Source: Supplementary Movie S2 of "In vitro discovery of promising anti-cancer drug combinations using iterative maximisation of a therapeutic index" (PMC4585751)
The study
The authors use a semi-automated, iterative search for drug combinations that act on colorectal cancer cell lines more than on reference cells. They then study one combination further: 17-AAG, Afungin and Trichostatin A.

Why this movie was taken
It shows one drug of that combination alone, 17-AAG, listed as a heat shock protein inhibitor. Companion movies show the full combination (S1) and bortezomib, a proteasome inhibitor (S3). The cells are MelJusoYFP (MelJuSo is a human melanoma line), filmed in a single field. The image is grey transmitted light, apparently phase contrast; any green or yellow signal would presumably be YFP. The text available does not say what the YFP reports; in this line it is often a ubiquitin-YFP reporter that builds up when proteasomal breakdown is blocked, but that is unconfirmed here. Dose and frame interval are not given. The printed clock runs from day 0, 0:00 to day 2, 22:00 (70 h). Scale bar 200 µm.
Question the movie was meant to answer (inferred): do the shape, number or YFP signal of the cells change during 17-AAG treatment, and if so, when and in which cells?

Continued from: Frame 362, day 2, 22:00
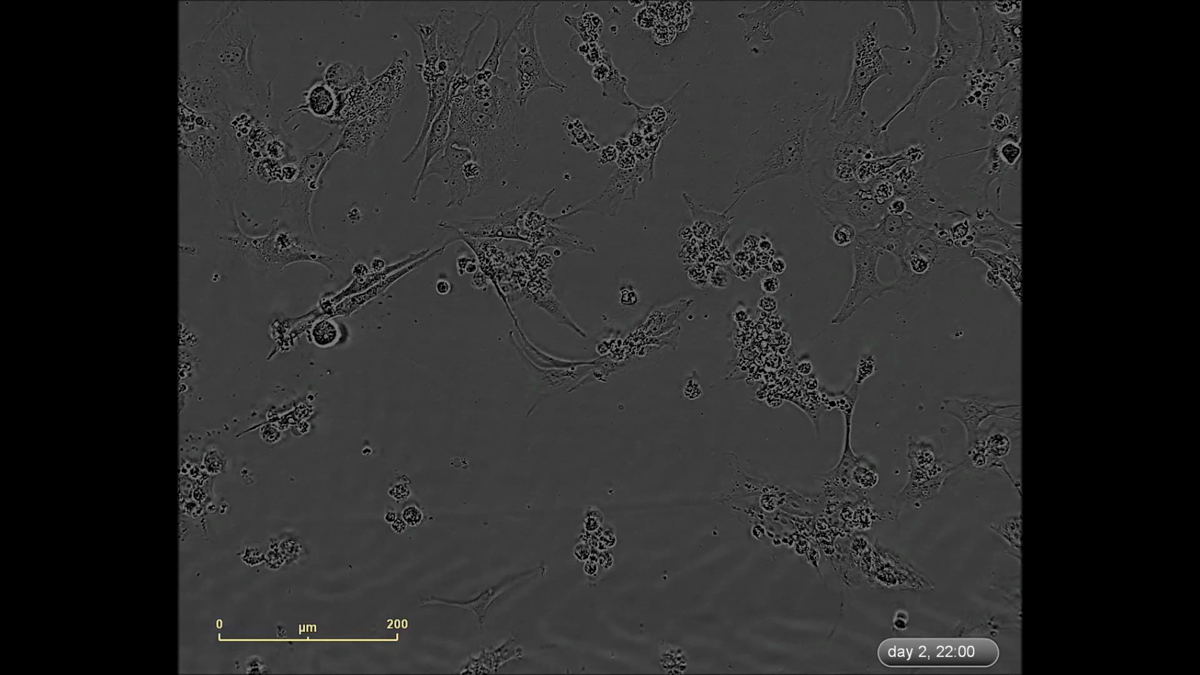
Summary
Melanoma cells stay spread by coupling integrin adhesions to a contractile actin cytoskeleton, and Hsp90 is known to keep many supporting kinases folded. At 0 h most cells were spindle-shaped or polygonal, and several were visibly in metaphase or anaphase; by 2 h most early round pairs had given way to spread cells, so division was still being completed. From about 8 h rounding outran mitosis: smooth spheres roughly tripled by 14 h and peaked near 22 h at about four times their starting number. Several arose directly from spread cells and never respread, and some beaded within hours. By 38 h many spheres were dull and granular, some with pale balloons, and had compacted into clumps while flat cells pulled around open holes. Adhesion was not lost everywhere: at 50 h survivors had bridged groups and spread anew, and between 64 and 70 h they still stretched, retracted and gathered rounded bodies. The slow, uneven response fits gradual client loss, with survivors perhaps protected by HSF1-induced chaperones or falling drug activity, but none of these was measured. Death is probable in most lasting round cells but unproven.

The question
Largely answered for shape and YFP. Shape changes from spread to rounded, beginning at about 8 h and greatest near 22 h, and unevenly even between neighbours; broad flat cells persist to 70 h. Cell number is not resolved, because clumps overlap, fragments resemble small cells, and cells can cross the field edge. YFP shows no sustained rise in any cell; the only signal, in one round cell at the upper edge, is gone by 2 h. The companion bortezomib film is a positive control: there many cells are YFP-positive from the first frame, most are bright by 14 h, and few if any flat cells remain at 26 h. The reporter therefore responds to proteasome inhibition, as ubiquitin-G76V-YFP does in this line (PMC3507821), and 17-AAG rounds cells without a comparable block. A mild slowing of clearance, or different display settings between films, cannot be excluded. The drug combination film is likewise almost free of YFP. Without untreated cells, attribution to 17-AAG is unproven.

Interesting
1. Adherent survivors at 50 and 70 h often look broader and thinner than the starting cells, and two that seem to round at 70 h form spheres about 30 µm across, against about 20 µm for early mitotic-looking cells. They could be polyploid after failed division, senescent-like, or swollen before death. The size difference is clear in these two, its cause uncertain. Nuclear-labelled tracking, DNA content and drug washout would test this.

2. Lasting round pairs and knots need not be arrested daughters. The left pair was two spread cells at 12 h, and the lower-centre spindle broke into a knot of round bodies between 14 and 16 h with no neighbour seen joining. Loss of adhesion followed by blebbing is likelier than mitotic arrest for these, though not for every sphere. Histone, phospho-histone H3 and caspase markers at shorter intervals would separate the two.

3. Flat cells collect rounded bodies: one picks up a lone body and another drags in the left pair between 68 and 70 h, and a clump jumped about 60 µm by 42 h when a ring of cells broke. Transport by contact is clear, engulfment a guess. Mixed labelled populations, confocal sections with a pH-sensitive dye, and myosin or cadherin inhibition would distinguish dragging from uptake.

